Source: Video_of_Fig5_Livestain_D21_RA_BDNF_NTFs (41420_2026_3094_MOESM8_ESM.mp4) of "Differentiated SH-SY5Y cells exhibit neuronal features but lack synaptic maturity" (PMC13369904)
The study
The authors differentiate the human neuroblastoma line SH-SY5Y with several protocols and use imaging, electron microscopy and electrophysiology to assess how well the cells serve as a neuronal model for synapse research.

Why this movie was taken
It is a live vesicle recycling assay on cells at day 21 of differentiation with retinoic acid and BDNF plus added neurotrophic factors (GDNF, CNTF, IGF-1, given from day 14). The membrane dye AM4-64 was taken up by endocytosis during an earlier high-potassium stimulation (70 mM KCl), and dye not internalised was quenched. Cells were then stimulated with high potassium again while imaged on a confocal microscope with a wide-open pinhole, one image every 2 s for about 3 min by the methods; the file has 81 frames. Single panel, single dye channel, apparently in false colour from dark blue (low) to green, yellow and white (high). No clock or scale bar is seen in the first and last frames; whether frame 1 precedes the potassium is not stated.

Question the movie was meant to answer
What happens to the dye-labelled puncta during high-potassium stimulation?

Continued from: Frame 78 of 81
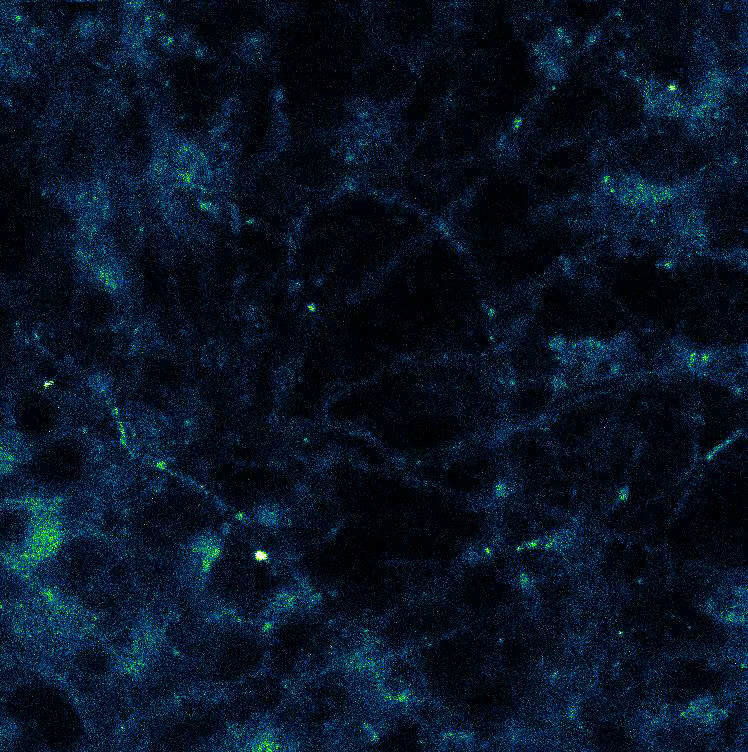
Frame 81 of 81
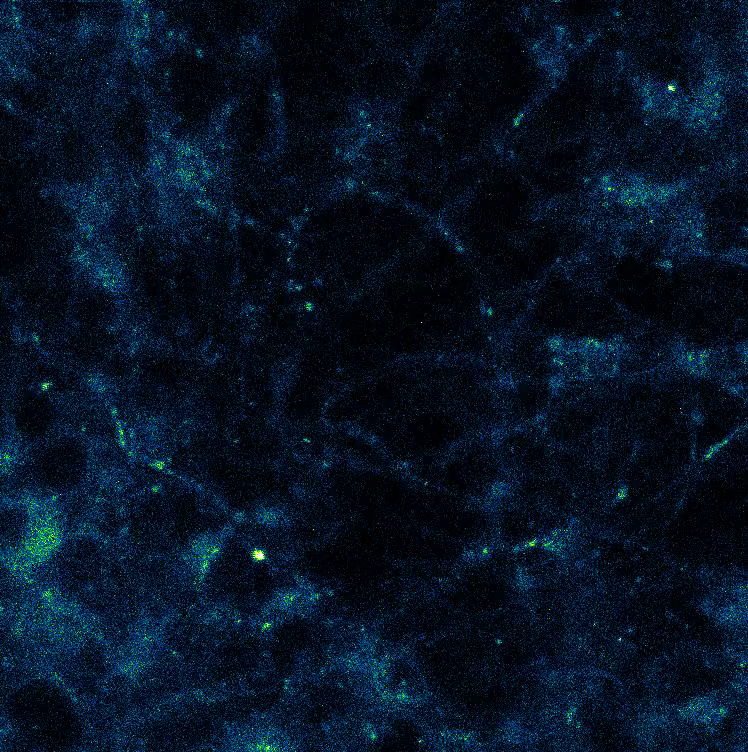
The cells end the recording with most of their dye still inside, so this movie shows no network-wide emptying of vesicles. By 160 s the beaded neurite's labelled streak and middle varicosity, the very intense spot and the cell-body label all remain; total label is roughly a quarter to a third below its starting level, shared between cell bodies and neurites.

The network shifts back at 156 s, and its puncta change with it. Those along the descending limb of the arching neurite are visible again, the one below the middle varicosity is partly back, and the compact spot where the beaded neurite meets the elongated patch becomes weak once more. Sites that lose and regain label as the field moves cannot be counted as release.

A small releasable pool, with most dye in endosomes or reluctant vesicles, would fit, and the modest dimming in the half minute after the first jolt is its best support. Without a known potassium onset, though, this field alone can neither establish nor exclude stimulated release; averaged puncta measurements against unstimulated controls would be needed.

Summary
In neurons, potassium depolarisation opens calcium channels, and calcium drives vesicle fusion; AM4-64 trapped in recycled vesicles then escapes and their puncta dim. Here the differentiated SH-SY5Y cells kept most of their dye for 160 s. The beaded neurite's streak and middle varicosity, the very intense spot and the grainy cell-body label all lasted to the end, so much of the dye probably sat in endosomes, lysosomes or reluctant vesicles.

The main loss was modest and shared. After a jolt at about 24 s the puncta together dimmed by about a fifth between roughly 32 and 60 s, then levelled off; cell bodies dimmed over the same period. Individual sites mostly came and went: the spot at the end of the beaded neurite faded, returned, moved toward the elongated patch at 54 s, faded again and was clear there from 102 s. The network almost vanished at 134 s but returned by 136 s, so the blackout was focal or mechanical, not release. The early jolt is the likelier sign of potassium addition, since two companion recordings brighten abruptly at a similar time and then dim.

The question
Partly. Most labelled puncta and cell bodies retain dye, and the puncta as a population dim modestly after the first jolt, without network-wide emptying. Of the puncta followed from just after that jolt to the blackout, about a quarter lost more than half their contrast; followed backward, about a sixth had gained as much, so most turnover is movement or refocusing and the net loss is small. Frames 1, 17, 55 and 81 show the retention, and frames 17, 25 and 35 span the dimming. This fits fusion of a small releasable pool, but focus drift, movement and bleaching remain alternatives, especially as cell bodies dim too. Frame 68 must be excluded from measurement, since frame 69 restores the network. Without a marked potassium onset or an unstimulated control, the movie cannot show that any loss was caused by potassium, nor exclude modest stimulated release.

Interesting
First, sites on the same neurite behave differently: the streak and middle varicosity stay lit while the smaller beads beyond the middle lose about a third of their label by 48 s. In hippocampal axons, boutons on one axon differ in calcium entry and in releasable vesicles (PMC3457933). I have low confidence that this explains the difference here, because focus differs along the neurite; calcium imaging with synaptophysin-pHluorin, using z-stacks and a calcium-free control, would test it.

Second, the cell bodies keep most of their dye throughout, which suggests that much uptake enters endosomes or lysosomes rather than releasable vesicles. Confidence is high for the retention, moderate for the compartment. LysoTracker or Rab5, Rab7 and LAMP1 markers, alongside loading without potassium, would separate constitutive from stimulated uptake.

Third, the very intense spot creeps toward the middle varicosity from about the first jolt, with a larger step near 80 s, and ends displaced by about twice its own width. It may be a large endosome in transport, a loose dye aggregate or part of a cell that slid after the disturbance. The displacement is fairly certain, its cause is not; a membrane marker and nocodazole, which disrupts microtubules, would help distinguish them.

